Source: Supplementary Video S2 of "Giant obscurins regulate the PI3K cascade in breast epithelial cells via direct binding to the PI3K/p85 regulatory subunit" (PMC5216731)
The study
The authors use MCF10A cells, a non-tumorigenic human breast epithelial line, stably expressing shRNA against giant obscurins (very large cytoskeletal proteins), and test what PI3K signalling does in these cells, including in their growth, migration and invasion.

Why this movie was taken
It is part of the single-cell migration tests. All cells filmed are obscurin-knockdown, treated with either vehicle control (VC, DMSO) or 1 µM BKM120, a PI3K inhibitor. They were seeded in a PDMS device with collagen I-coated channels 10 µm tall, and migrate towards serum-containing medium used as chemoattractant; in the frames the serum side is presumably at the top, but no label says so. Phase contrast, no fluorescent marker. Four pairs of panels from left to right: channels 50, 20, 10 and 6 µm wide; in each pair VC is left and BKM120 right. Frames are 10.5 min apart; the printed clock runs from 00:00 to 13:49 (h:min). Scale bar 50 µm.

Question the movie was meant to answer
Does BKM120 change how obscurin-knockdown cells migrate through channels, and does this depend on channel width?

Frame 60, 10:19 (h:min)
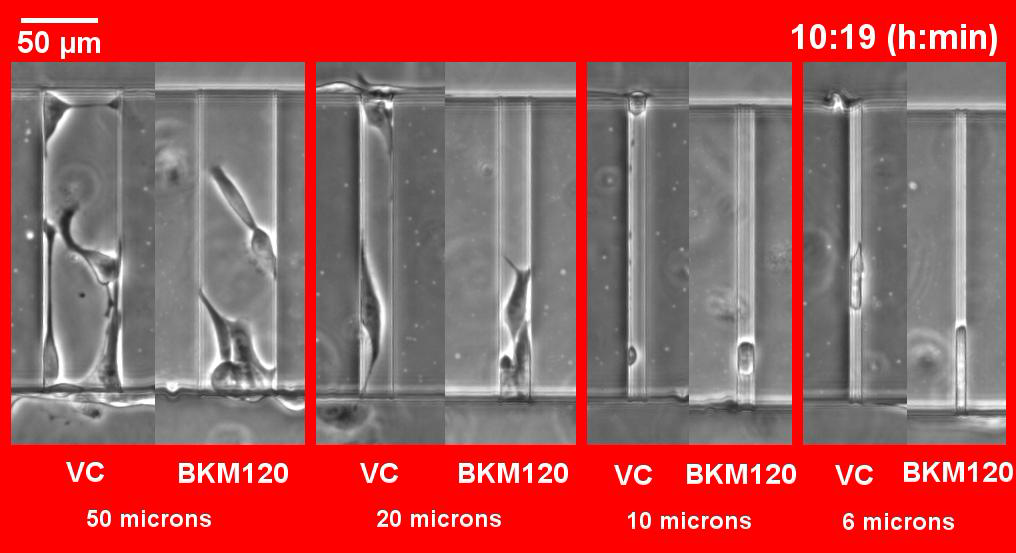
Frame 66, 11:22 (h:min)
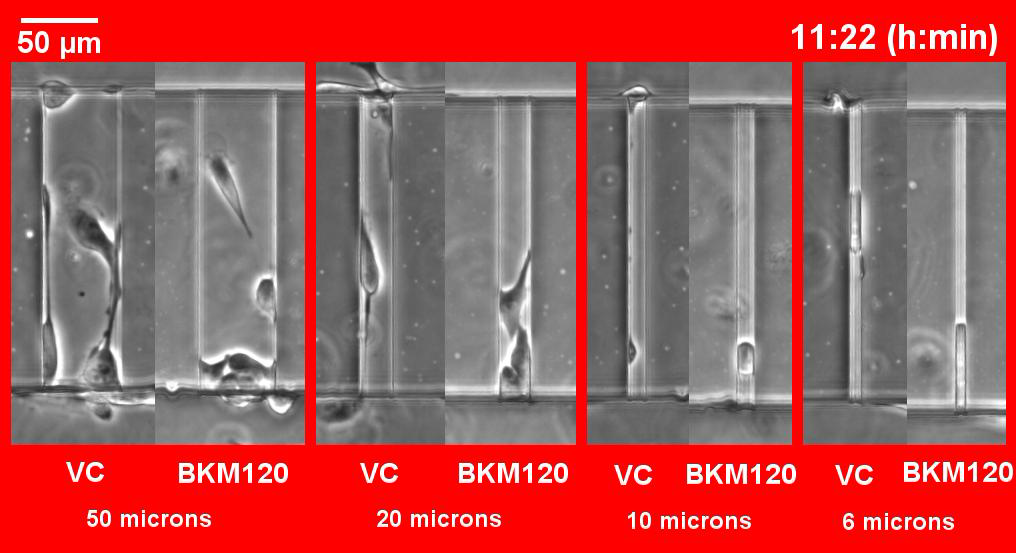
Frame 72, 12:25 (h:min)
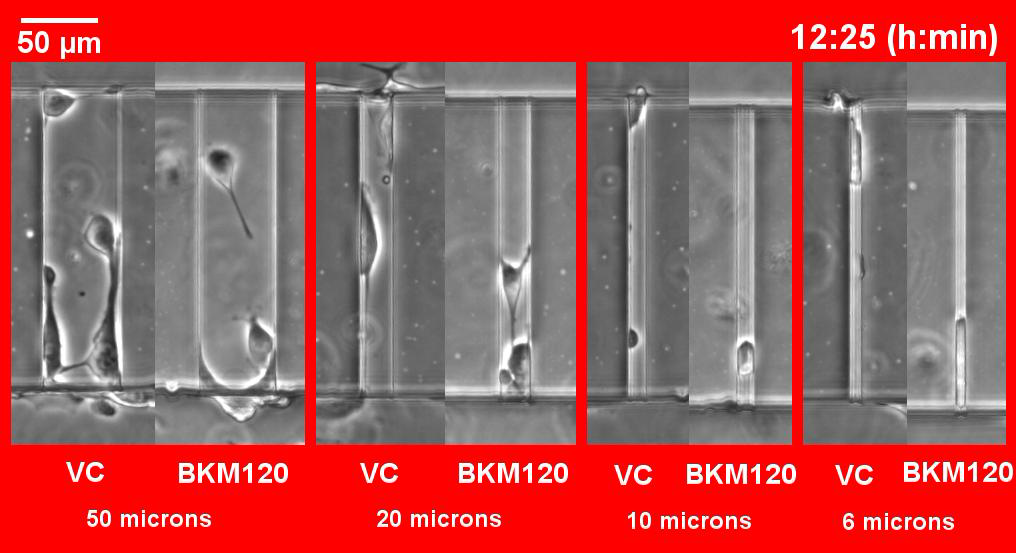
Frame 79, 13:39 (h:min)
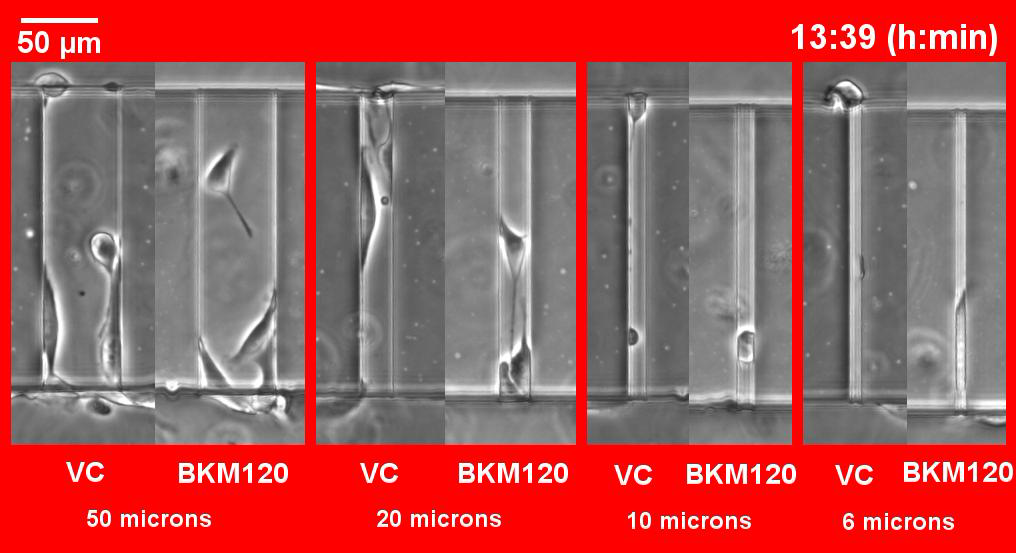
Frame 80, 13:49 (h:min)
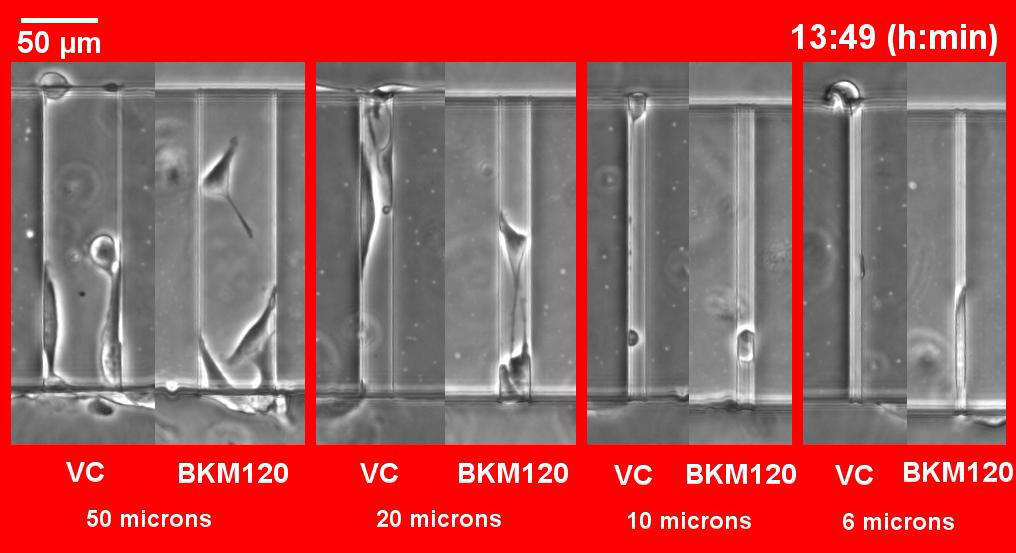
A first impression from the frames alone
Treated cells in every width become more motile late, in the same window (after about 11:40-12:25). For about 11 h the treated narrow-channel cells are plugs or stretch on the spot. Then the 20 µm leader carries its body up about 40 µm in roughly 2 h, and the 6 µm cell gains 15-20 µm at its tip while drawing in its rear. The 10 µm plug moves 6-8 µm at both ends, and the two free 50 µm cells re-extend toward the exit side. These cells sit in separate channels, so the shared timing suggests a common cause. Inference: PI3K inhibition is wearing off (drug uptake by PDMS, metabolism) or the cells bypass it through receptor feedback, which is known for PI3K inhibitors in other cells. If so, pooling the whole movie underestimates the early drug effect and hides an adaptation phase. Chance in a few cells, or slow build-up of adhesion, is also possible.

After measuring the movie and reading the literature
Three drug-treated cells speed up near the end
In the last two hours of the film, the leading cell in each of three narrow channels given a PI3K-blocking drug moves faster at about the same time, but two of the three had made nearly as fast advances hours earlier and the widest channel was busiest before this, so the film cannot show whether the drug is wearing off.

The reader saw treated cells in every channel width become more motile in the last two hours and inferred that PI3K inhibition was fading. That cause cannot be tested here: the movie has no measure of PI3K activity, one lead cell per narrow channel, and ends during the event. The LY294002 movie stops at 08:13.

The late acceleration is real in 3 of 3 narrow-channel lead cells. After correcting an upward drift that is almost over by then, fronts are fastest in the last windows: 15.9 µm/h at 20 µm width, 10.6 at 6 µm and 5.4 at 10 µm. Fitted breaks fall at frames 67-73. Shared flashes show that the treated panels run on one clock; focus and intensity are steady. A circular-shift test gives p = 0.001-0.005 for the three-cell coincidence, which speaks against pure chance, but the window was chosen after looking and two of three cell pairs are not significant.

Other parts fail. The 10 µm plug moved both ends about 15 µm in frames 12-45 and then paused. The 20 µm tip advanced 27.5 µm in frames 38-56 and then fell back. Those bouts reached 4.6 and 12.8 µm/h, close to the final rates. The 6 µm cell is the exception: it only crept before its burst. In the 50 µm channel the round cell spreads near 8 h, a second cell travels down at 32 µm/h before the window, and changed area falls by 38% as the window begins. Both upper cells do re-extend upwards at frames 74-80, as the reader said, but I did not measure that.

I favour stop-and-go migration, about 60%: forward bouts overlapping at the end. The 20 µm bout follows reorientation of the leading process and separation from the follower. Slow adhesion is next. Drug loss or adaptation remains possible: no refresh is described, PDMS takes up some drugs over time, and PIP3 feedback is proposed in MCF10a. DMSO panels are a weak control because most lead cells had left.

The paper plots mean speeds and tracked cells for up to 8 h. Supplementary Figure S2L pictures the late 6 µm protrusion at '630 min'; by eye its series matches movie frames 20-80, so those panels appear re-zeroed by about 200 min.

Verdict: a small late acceleration in three cells; common cause untested; common onset in every width and earlier stillness not confirmed.

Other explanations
1. Drug effect weakening (PDMS uptake, metabolism, feedback), about 15%. For: shared clock, 3 of 3 lead cells, late upward re-extension at 50 µm; no refresh described; PDMS uptake of other drugs is variable and time dependent. Against: the 50 µm activity starts about 4 h earlier and declines in the window; the fastest treated movement precedes it and runs away from serum; the 10 µm cell stays a blunt plug at 5 µm/h. Untested: PI3K activity and drug level.
2. Slow adhesion, spreading or gradient build-up, about 20%. For: the round 50 µm cell spreads only after about 8 h; the 6 µm cell creeps steadily, loses its bulb outside the channel and frees its rear before its burst. Against: the 10 µm cell was spread at frame 1 and then rounded up.
3. Imaging or stage artefact, <5%: drift corrected, focus and intensity flat. A temperature or stage disturbance without optical trace is not excluded.
4. Off-target microtubule action of BKM120 changing with time: effect reported at >=1 µM; nothing on timing.
DMSO comparison is weak: only the VC 6 µm front was tracked (36.6 µm/h before exit). Changed area in the last window versus the one before: 50 µm 2186 to 1999, 20 µm 865 to 889, 10 µm 112 to 154, 6 µm 545 to 312 (the cell leaves). No large common rise, but the lead cells had mostly left.

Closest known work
Nearest opened: PMC5216731, same cells and movie; lower mean speed under BKM120. Left as new: only the timing in three cells.
PMC3790768 (opened, passages): MCF10a tracked for 18 h with PI3K inhibitors, MDA-MB-231 in gradients; inhibition slows cells, movement persists. Differs: open surfaces, other inhibitors, no late recovery in the passages read.
PMC4787766 (opened, passages): proposes PIP3 transcriptional feedback in MCF10a; no migration recovery or BKM120.
PMC7715030 (opened, passages): HER3 rises under PI3K/AKT inhibitors (48 h) in basal triple-negative lines; no motility.
PMC5240851 (opened; only abstract-level passage returned): drug absorption by PDMS is variable and time dependent; not BKM120.
PMC5347140 (opened, passages): BKM120 disturbs microtubules at >=1 µM.
PMC5647329 (not opened, listing only): intermittent T-cell migration.
Eight searches showed no report of timed recovery of migration under BKM120 in channels; the search covers titles and abstracts only.

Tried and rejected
First registration gave false zero drift because the fixed red label was in the crop; redone. A check failed on a function argument. Drift, focus and brightness as cause: rejected. Common onset at all widths: rejected for 50 µm. 'Static for 11 h': rejected for the 10 and 20 µm lead cells; the 6 µm front crept. LY294002 movie: too short. Positive control: the VC 6 µm front tracker follows its exit run; values after it leaves are not meaningful.

